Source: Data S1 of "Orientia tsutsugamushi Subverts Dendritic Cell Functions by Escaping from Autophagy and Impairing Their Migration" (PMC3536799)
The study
The authors grow dendritic cells from the bone marrow of Rag2 knock-out mice, expose them to the intracellular bacterium Orientia tsutsugamushi (live or UV-inactivated), to LPS or to both, and study their activation, autophagy and migration.

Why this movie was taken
It is the unstimulated (immature) cell control in a 3D migration assay; other movies show the treated cells. Cells were mixed into collagen (1.5 mg/ml) and cast in a channel slide; after the gel set, collagen mixture with the chemokine CCL19 (1.2 µg/ml) was cast on the opposite side to form a gradient. Single panel, greyscale transmitted light (DIC-like), no fluorescent marker. At the start the cells fill the lower part of the field and the upper part is empty gel; the CCL19 side is not labelled but is presumably the top. Cells were tracked every 2 min per frame for 4 h. No clock or scale bar; some frames of the file are repeats.

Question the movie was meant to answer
How do unstimulated dendritic cells behave in collagen with a CCL19 gradient, in speed, direction and distance moved?

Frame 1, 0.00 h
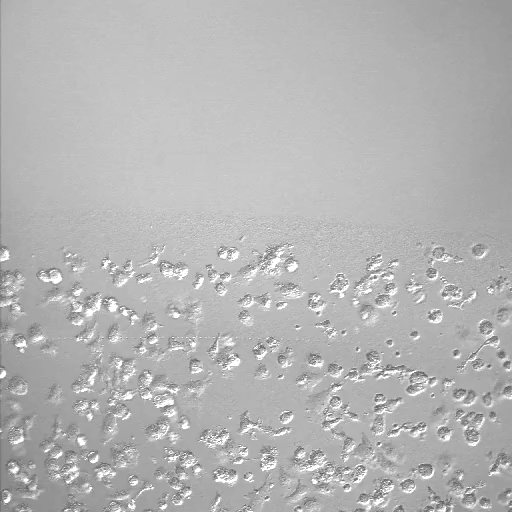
These are bone-marrow-derived dendritic cells embedded in a collagen mesh, with CCL19 diffusing in from a second gel that presumably lies beyond the cell-free region. Dendritic cells sample tissue while immature. Once activated, they typically raise the receptor CCR7, which reads CCL19 and guides them toward lymphatics and lymph nodes. In other 3D-gel work they crawl in an amoeboid way, with actin pushing the front forward and myosin contraction squeezing the nucleus through the pores, largely without integrin adhesion. These cells received no LPS or bacteria, so CCR7 is probably low on most of them. The movie therefore asks how much they move, and whether they move up the gradient, without a maturation signal.

At the start the population stops at a fairly sharp front, with no cells visible in the gel beyond, so any later entry there can be read as migration. The cells are already diverse: many are rounded, some are rough-surfaced, probably from ruffles or short dendrites, and a few are stretched into long processes. Many sit in clumps or chains, and blurred cells lie at other depths, as expected in a 3D gel. The elongated shapes suggest that some cells are already polarised, but they share no obvious direction, and one frame cannot show motility or sensing of CCL19.

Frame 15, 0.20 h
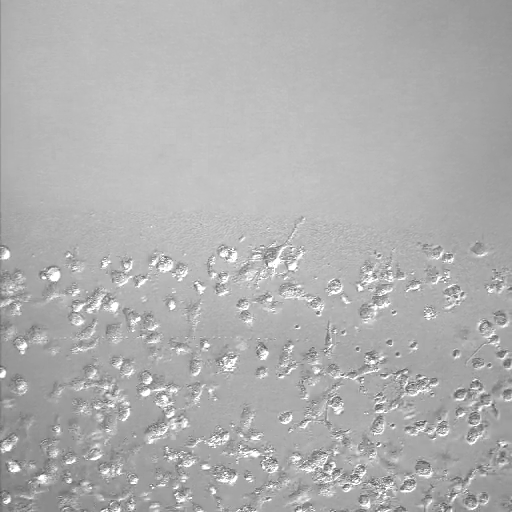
Within 12 minutes, many of these unstimulated dendritic cells are already reshaping and shifting, so they can move without a maturation signal. Rough-surfaced cells ruffle, stretch, round up again and swap neighbours within the clumps, whereas many smooth, round cells barely leave their places. This mix probably reflects differences in polarity, viability or maturation, as marrow cultures often contain some spontaneously matured cells.

The clearest event is at the front, where a cell in the central clump sends a thin process about two cell diameters long into the empty gel. It extends mostly up to 0.17 h and then changes little, while the cell body stays in the clump. Actin polymerisation probably drives it between collagen fibres, but the body has yet to follow. Farther left along the front, a branched cell that lies just ahead of two rounded neighbours until about 0.14 h instead draws back against them by 0.20 h. A spindle-shaped cell deeper in the gel also points toward the presumed CCL19 side, yet other processes point elsewhere and the front as a whole has not advanced. This fits local exploration; it is too early to call it chemotaxis.

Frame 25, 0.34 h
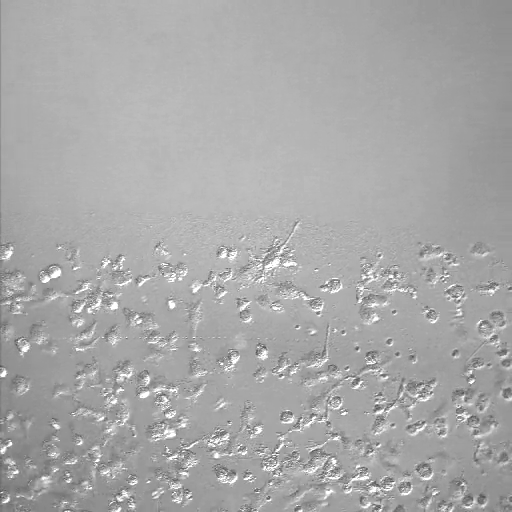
One unstimulated dendritic cell near the front shifts its whole body, but only back to where it had been: it stretches out again from the two neighbours it had drawn back against, separates by about 0.31 h, and lies roughly one cell diameter nearer the presumed CCL19 side, close to its position at 0.14 h. Front protrusion followed by rear contraction would explain each step, and the to-and-fro looks more like a random walk than a climb.

Most of the motion is still local remodelling. At the front, the long-process cell has not pulled itself forward: its tip is slightly retracted, while the clump around its base has become more spiky and spread. The process therefore looks more like a probe than a committed leading edge. The spindle-shaped cell deeper in the gel is similar, its upper tip holding or slipping back slightly while its base appears bent sideways. Other cells stretch in mixed directions, and smooth round ones mostly stay put.

Near the front, a bright, lobed mass resolves into two rounded bodies by 0.34 h. Two bodies already lay there at the start, so these are more likely neighbours pressing together and parting than a division.

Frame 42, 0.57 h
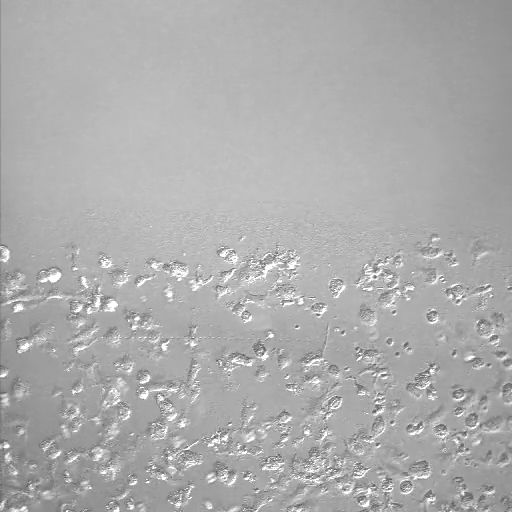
The unstimulated dendritic cells keep probing the gel, but their protrusions often fail to become migration. The front cell withdraws its long process: the tip holds until about 0.42 h, is much shorter by 0.47 h and gone by 0.50 h, leaving a spread, lobed clump in place. This strengthens the probe reading. Probably actin disassembly and myosin pulling took the process back because no guidance signal or grip stabilised it, although it could partly have left the focal plane. Whole-body steps reverse too: the cell that had stepped out ahead of its two neighbours at the left of the clump falls back from about 0.36 h and has merged with them again by 0.43 h.

The same cycle appears elsewhere. A cell in a clump behind the front sends a process toward the presumed CCL19 side, touching or nearly touching a small neighbour by 0.49 h, then largely loses it by 0.57 h. The spindle-shaped cell keeps a thin process while its body stays behind. One front cell raises a small lobe toward the empty gel, but the population edge has not advanced. Weak CCR7 signalling or an immature gradient could both explain this.

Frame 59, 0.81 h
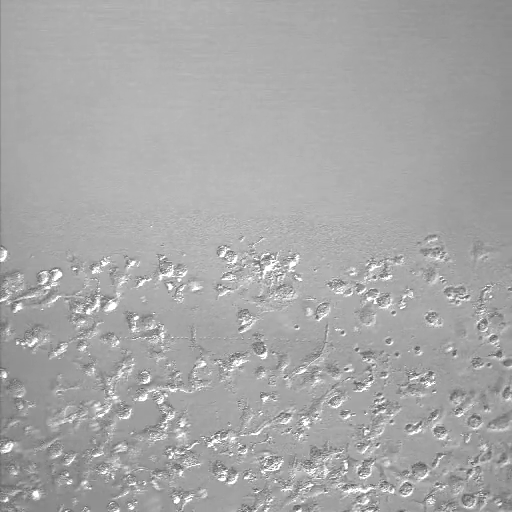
The unstimulated dendritic cells are motile, but they still share no direction, and this interval gives the best example yet of a cell heading away from the presumed CCL19 side. Left of centre, a small upright cell sends a thread deeper into the gel by 0.66 h. Its bright body then appears to shift along this track by about a cell length, leaving a thin strand at its old position by 0.81 h. The strand is probably a trailing tail held by the collagen that has not yet retracted.

The spindle-shaped cell near the centre keeps its upper tip in place while it stretches sideways and deeper into a long curve, so its shape alone does not predict forward travel. Nearby, a horizontal process lengthens until about 0.70 h and then mostly holds, meeting or overlapping a neighbour. Clumps near the front loosen and put out short spikes, but the population edge stays put. This favours undirected exploration, probably with little CCR7 guidance, though the gradient may still be forming.

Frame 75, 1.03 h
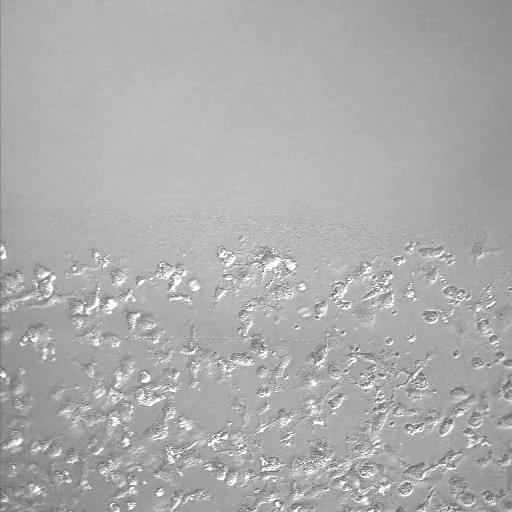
The unstimulated dendritic cells keep crawling in short, differently aimed steps, and protrusion now sometimes does lead to body movement. The spindle-shaped cell holds its long curve until about 0.92 h, then draws in its rear and gathers by 1.03 h into a compact body just below its upper tip. This is a small net step toward the presumed CCL19 side, probably made by myosin contracting the rear while the front stays held in the collagen.

Other cells move differently. Left of centre, a cell travels sideways by about one cell diameter from 0.92 h, reaching the base of the persistent strand. That strand has barely shortened, so my reading of it as a trailing tail is now less secure. The horizontal process nearby is gone by 0.85 h, whereas a new oblique one appears right of centre by about 0.97 h. Front cells at right spread mainly along the edge, which has not advanced. This still favours exploration over chemotaxis.

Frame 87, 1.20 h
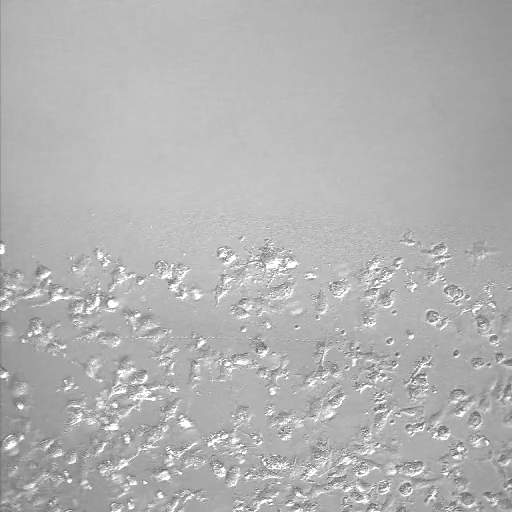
The unstimulated dendritic cells continue to extend, retract and re-round without a shared heading, and the persistent strand left of centre now ends its cycle. It still stands above a cell stretched sideways at 1.15 h. That cell is more compact by 1.17 h, and by 1.20 h the strand has largely collapsed into or beside it. This makes a live, contractile process more likely than a passively stuck tail, although its owner remains uncertain.

The oblique process right of centre loses its deeper arm, while its arm toward the presumed CCL19 side ends up shorter and thicker. Probably actomyosin tension withdraws extensions that fail to stabilise. Further left and deeper, neighbouring cells rearrange into a tangle of processes, and an upright cell at its edge gives way to a slanting chain reaching away from the front.

At the front, the central clump stays spiky, and one small cell at right pushes a short projection into empty gel while its elongated neighbour rounds up. The population edge otherwise holds, so active shape change still yields little net migration.

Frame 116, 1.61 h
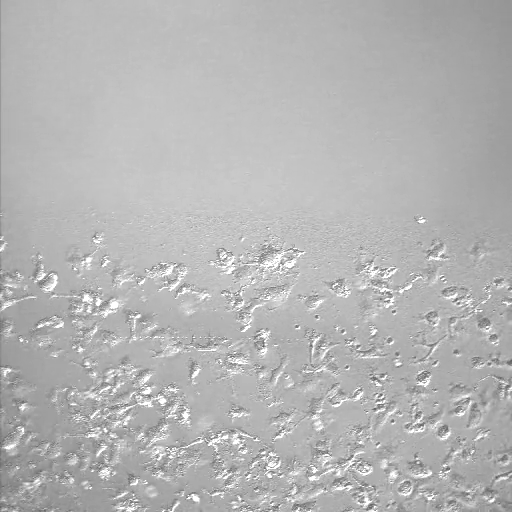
Two front dendritic cells have now moved their bodies into the previously cell-free gel, the first convincing steps past the original edge. The small cell at right follows the projection it made at 1.20 h: it advances in steps, leaves its neighbours, and by 1.54 h lies about two of its own small diameters ahead of them, then shifts sideways, rounds up and pauses. At left, another advances about one diameter, mostly early, and stays linked to cells behind by a thin strand, probably its tail or a neighbour's process.

This suits amoeboid crawling, and a few spontaneously matured cells could be sensing CCL19, but random movement at an edge beside empty space would also produce such entries. Other cells argue against shared guidance: one extends backward from the central clump, and deeper cells build long sideways arms into an arch by 1.61 h. Near the left edge, a long sideways process peaks around 1.40–1.47 h, then thins and appears interrupted. Most of the front still holds.

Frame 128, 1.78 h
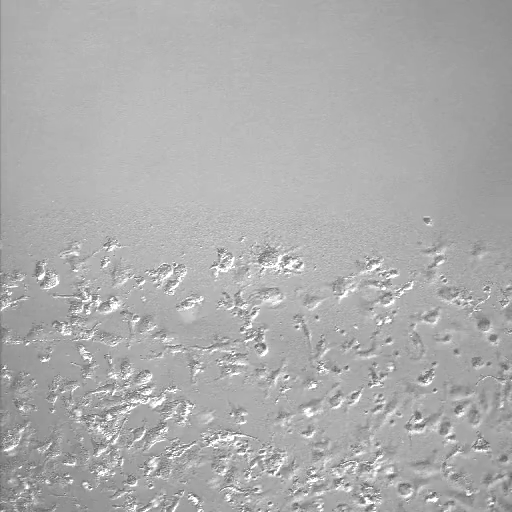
The two dendritic cells that entered the empty gel do not keep going. The one at right edges slightly forward until about 1.69 h, then slips back and sideways, ending level with its start. The one at left stretches arms to both sides and shifts along the edge, while a neighbour behind it crawls obliquely up toward the front by about one diameter. The entrants' lack of persistence weakens the chemotaxis reading and suits a random walk, although a shallow CCL19 gradient is still possible.

Headings elsewhere stay mixed. An elongated cell behind the front-left clump contracts, drops about half a cell diameter deeper by 1.72 h, and then spreads sideways. Right of centre, a cell gathers into a spindle with its body toward the presumed CCL19 side and a thin tail behind, apparently making a small step that way. The oblique branched cell curls into an oval outline, while the arch's left arm shortens and its right arm holds. Probably actin extension and myosin contraction keep cycling without a stable front. Focus shifts at right, so fading processes there are not clear retractions.

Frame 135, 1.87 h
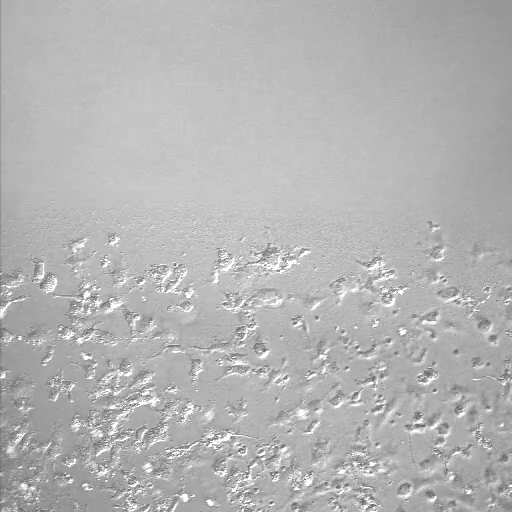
The dendritic cells keep resetting their polarity, and few turn a stretch into travel. The spindle right of centre draws in its rear tail between 1.82 and 1.85 h and rounds up at its forward end. This supports the earlier reading of a small step toward the presumed CCL19 side, but the cell then goes no further. Myosin contraction probably clears the tail while no new front forms.

Of the two cells that entered the empty gel, the left one withdraws its side arms and becomes compact, while its neighbour draws nearly level with it. The right one loses ground, dropping back obliquely toward a neighbour by more than half its own diameter. In the central front clump a rounded cell spreads into a point toward empty gel, while the cell beside the clump sends a stiff process backward by 1.82 h. Deeper at right, another cell grows a long, thin thread away from the front. These opposed headings still favour exploration over CCR7-guided migration, and the population edge holds.

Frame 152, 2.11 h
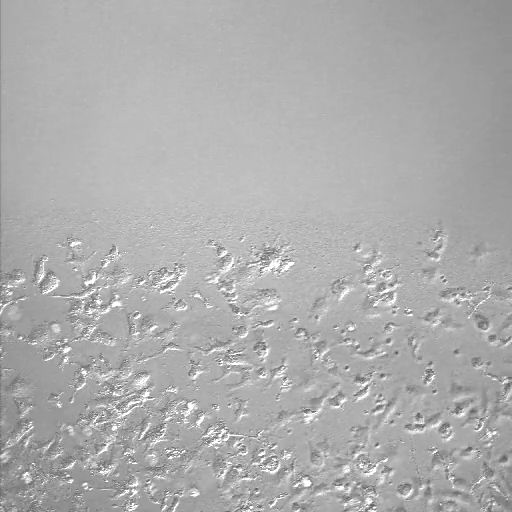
The most persistent traveller so far shows that an unstimulated dendritic cell can sustain motility yet follow no gradient. A small cell leaves the right tip of the central front clump by about 1.91 h and moves steadily sideways by three to four typical cell diameters, five or six of its own, arcing slightly into empty gel and then back to the neighbouring front clump by 2.11 h. Nearby cells do not drift with it, so it probably crawls by steady front extension and rear contraction. Its path across the presumed CCL19 axis suits random migration with weak CCR7 guidance.

Both cells that had entered the empty gel now give ground. The right one keeps backing up and lies against the front column by about 2.0 h, while the left one stretches backward and drops by about half a cell diameter. Neither shows a lasting climb up the gradient.

Deeper at left, a spiky mass resolves by 1.99 h into two bodies, probably overlapping neighbours. One becomes comma-shaped and steps toward the presumed CCL19 side over a thin tail, while the other stays behind. The arch's remaining cell gathers its body but keeps its right arm. Headings remain mixed and the front holds.

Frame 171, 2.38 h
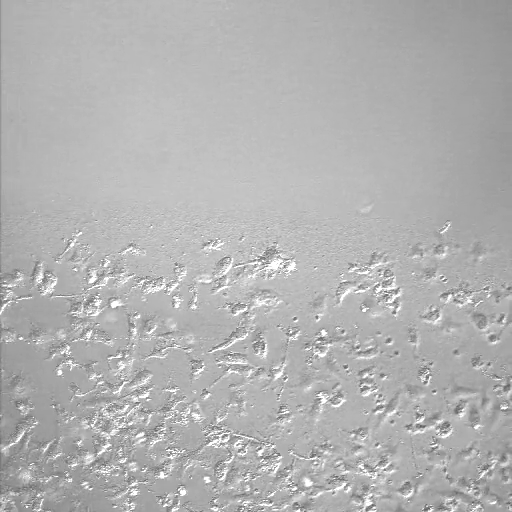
At least one dendritic cell has probably gone farther into the empty gel than any before, although most of the population still explores locally. An out-of-focus cell appears just ahead of the right-central front clump by about 2.20 h and moves toward the presumed CCL19 side, ending about two cell diameters beyond its neighbours. A blurred patch already lies beside that clump while the sideways traveller is still sharp next to it, so this is probably another cell, crawling at a different depth. A single runner could be a spontaneously matured, CCR7-bearing cell or a random walker. Further right, the small cell that had entered the gel and then backed into the front column goes out again: it stretches forward from about 2.27 h and its body follows by 2.38 h.

Other cells keep mixed headings. At the left front, one lengthens obliquely into the gel from about 2.31 h. Deeper, a rounded cell near the centre becomes club-shaped by 2.29 h as a sideways process lines up behind it as a tail, but its body does not move. Left of it, an upright process extends several cell diameters away from the front by 2.29 h, then partly fades. The central front clump extends a process sideways without advancing. Individual entry is therefore possible, but collective chemotaxis remains absent.

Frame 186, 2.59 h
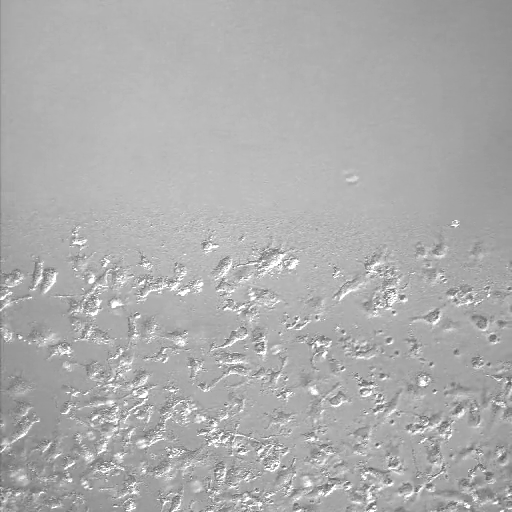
One unstimulated dendritic cell now sustains travel toward the presumed CCL19 side, firmly placing it in previously empty gel. The out-of-focus runner first moves obliquely, then from about 2.52 h almost straight ahead, gaining roughly two typical cell diameters, or three of its own, by 2.59 h. Its neighbours do not drift with it, so it is probably crawling by steady actin-driven front extension and rear contraction. Such persistence suits a spontaneously matured, CCR7-bearing cell, but one track cannot exclude a random walker.

The small cell farther right does not follow: it gains a little ground until about 2.49 h, then rounds up and slips sideways. At the left front, a cell stretches upright by 2.52 h and gathers slightly forward.

Behind them, cells still cycle without a common heading. A thread pointing away from the front, near the centre, is largely lost, and deeper at left sideways processes lengthen by 2.49 h, then shorten or break up. The runner remains the exception, with no collective advance.

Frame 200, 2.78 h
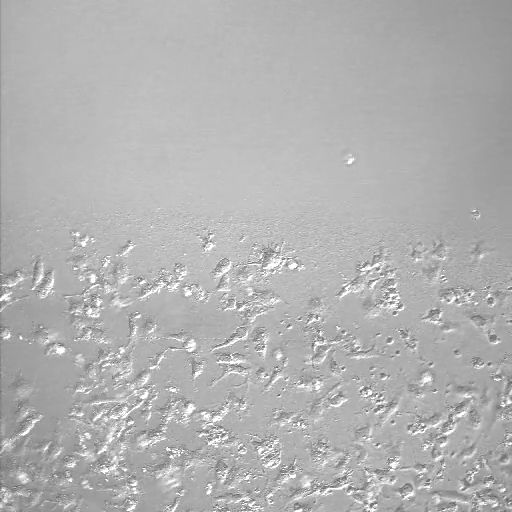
The two leading dendritic cells now behave differently, which favours individual motility over a shared response to CCL19. The runner gains about one more typical cell diameter toward the presumed CCL19 side, mostly by 2.69 h, then nearly pauses. It also comes into sharper focus, so it is probably crawling in depth too. The small cell farther right, which had rounded up, resumes travel: mainly sideways until about 2.69 h, then forward. At the left front, a small cell appears to leave the edge obliquely, stretching into sparse gel.

Behind them, a club-shaped cell keeps both its blunt body and its trailing tail in place, so its polarised shape does not by itself mean travel. Its deeper neighbour withdraws the bulbous end of its sideways arm by 2.66 h. To their left, a cell stretches into a long, curved process meeting a bright round neighbour, and the central front clump grows spikier without advancing. A few cells therefore migrate, but most still only remodel.

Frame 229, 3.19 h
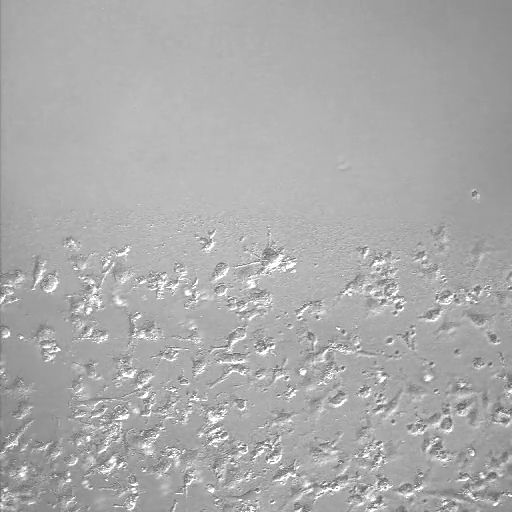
The two leading dendritic cells now reverse roles, so forward travel is not sustained even in the cells that entered the empty gel. The runner drops back about one of its own diameters by 2.92 h, then mostly wanders and fades by 3.19 h, probably by crawling out of focus. This weakens the idea that it was a CCR7-bearing cell following CCL19. The small cell farther right first drifts sideways and back, then from about 2.99 h heads almost straight toward the presumed CCL19 side, gaining nearly two of its own diameters. Such switching suits individual random migration, though weak or intermittent sensing remains possible.

Behind them, protrusions still turn over. The club-shaped cell stays in place while its tail thins and bends, and the curved process withdraws from its bright neighbour by about 2.99 h. At the left front, one elongated cell rounds up beside a still-stretched neighbour, while the cell that seemed to be leaving the edge gains no further ground. The central front clump keeps its long sideways process, adds an upright spike by about 2.94 h and grows two slender processes on its other side that have shortened again by 3.19 h, all without moving forward.

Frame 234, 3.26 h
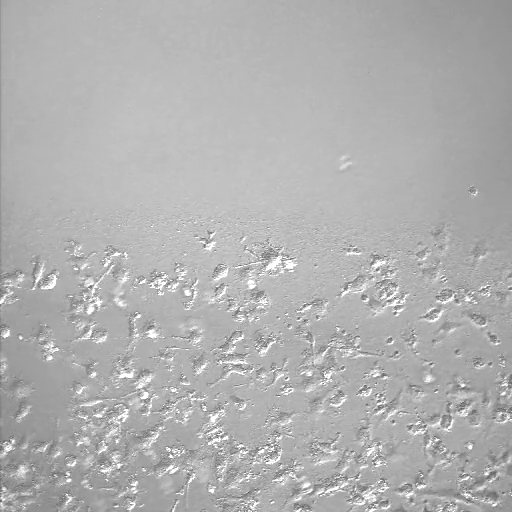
The runner has not left: it fades further at 3.22 h, then returns as a brighter two-lobed body in nearly the same place by 3.26 h. My suggestion that it crawled out of focus for good was therefore premature; it is probably bobbing in depth and changing shape, without clear progress. The small leader farther right rounds up and gains less than one diameter, so its straight run has slowed. Neither cell shows the sustained advance expected of strong CCR7 guidance.

At the right-central front, a small cell flattens by 3.22 h and slides sideways along the edge by about one diameter. The central clump largely withdraws its upright spike while keeping its sideways process. Behind the left front, a slanting process straightens and lengthens by 3.22 h, then holds, whereas a stretched cell near the left margin gathers into a compact body, probably by myosin contraction. The population edge still does not advance.

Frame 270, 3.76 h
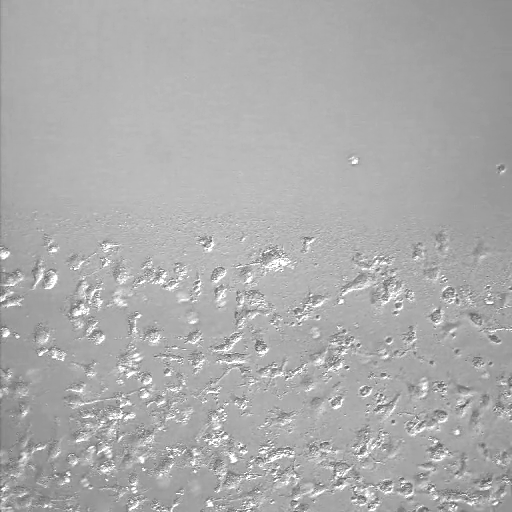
The two leading dendritic cells stay ahead of the population, but neither tracks steadily toward the presumed CCL19 side. The small leader at right first moves mostly forward, then mainly sideways between about 3.41 and 3.65 h, and steps forward again by 3.76 h, gaining roughly two of its own diameters forward and nearly three sideways. The runner drifts sideways by about two of its own diameters until 3.44–3.48 h, then returns close to its start as a compact, better-focused cell. It can move without progressing, which supports a random walk over strong CCR7 guidance.

The small cell that had been sliding at the right-central front also keeps going along the edge by about three typical cell diameters, arcing slightly into sparse gel and reaching the side of the central clump. This recalls the 2.11 h traveller, but with the opposite heading.

Behind them, the central front clump loses spikes and becomes more compact, an upright process deeper near the centre is gone by 3.76 h, and the long sideways process deeper at left persists. Actomyosin contraction probably withdraws the unstable extensions. The population edge still has not advanced.

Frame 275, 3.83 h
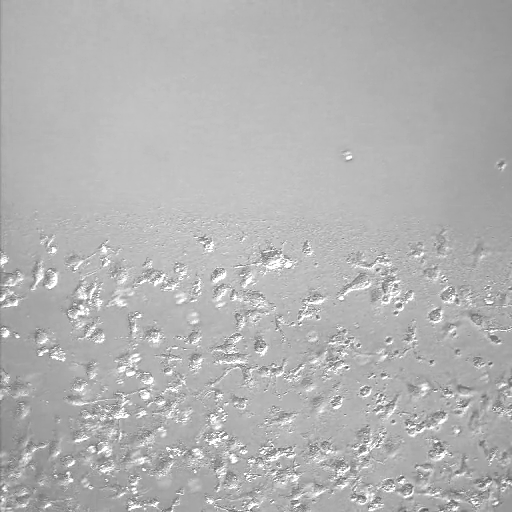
The dendritic cells show only small steps over these few minutes, with no turn toward sustained migration. The runner stretches obliquely at 3.79 h, then shortens into a two-lobed body by 3.83 h, having moved less than one diameter sideways and slightly toward the presumed CCL19 side. This looks like one extend-and-contract cycle, probably front protrusion followed by myosin-driven shortening. The small leader farther right edges forward by less than half a diameter. Both gains are too short to revive the chemotaxis reading.

The right-central front cell that had been sliding along the edge draws in its side arm and becomes compact, so its sideways run pauses. At the left front, a thin process more clearly spans the gap between two neighbours, but contact cannot be confirmed. Deeper at left, a thread points away from the front by 3.79 h, while the long sideways process persists. Protrusions therefore still arise in opposed directions, and the population edge holds.

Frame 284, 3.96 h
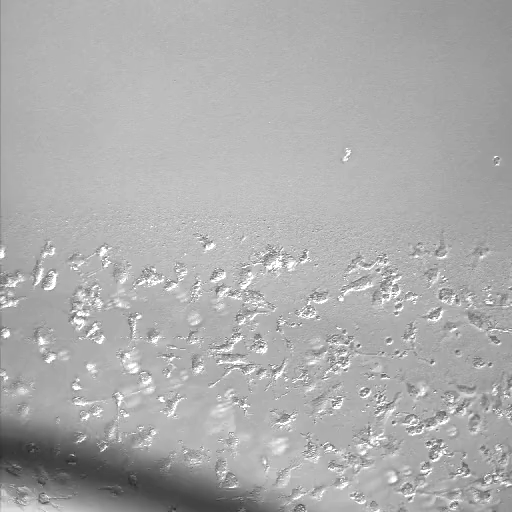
The dendritic cells end the recording much as they have behaved throughout, actively changing shape but gaining little ground. The runner stays essentially in place, shifting by less than a diameter and stretching from a compact, two-lobed body into an upright one by 3.96 h, probably by new actin extension without net travel. The small leader at right moves about half a diameter obliquely forward. Behind them, a right-front cell shows a thin spike toward the presumed CCL19 side, but its body does not advance. Deeper at left, the long sideways process and the thread pointing away from the front both persist.

A dark band sweeps in after 3.89 h, probably a bubble or fluid edge, so the sudden loss of cells around it is not migration or death.

Over nearly 4 h, these unstimulated cells are motile, but few travel far and most keep no heading. That fits weak CCR7 guidance, although neither CCR7 nor the gradient was measured here.

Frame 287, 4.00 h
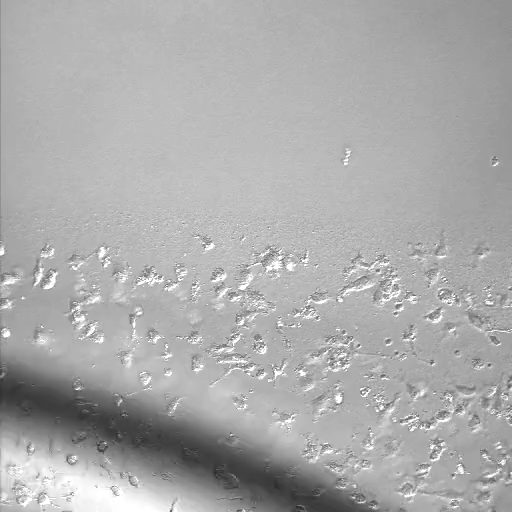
The dendritic cells that can still be judged barely move in these last minutes, so the recording ends without any turn toward guided migration. The runner stays in place while its upright body becomes more beaded, probably a small actomyosin shape change without travel. The small leader at right shifts sideways by less than half a diameter. The right-front spike persists without its body following, and the central front clump holds.

Deeper at left, the thread pointing away from the front and the left arm of the long sideways process are no longer visible, and a clump nearer the front looks thinner. The dark band has swept over or beside these cells, so I would not read this as retraction or dispersal. Several rounded cells keep their positions after it passes, which argues against bulk flow of the gel there. Many blurred cells at other depths also vanish, perhaps because a retreating fluid edge changes the optics.

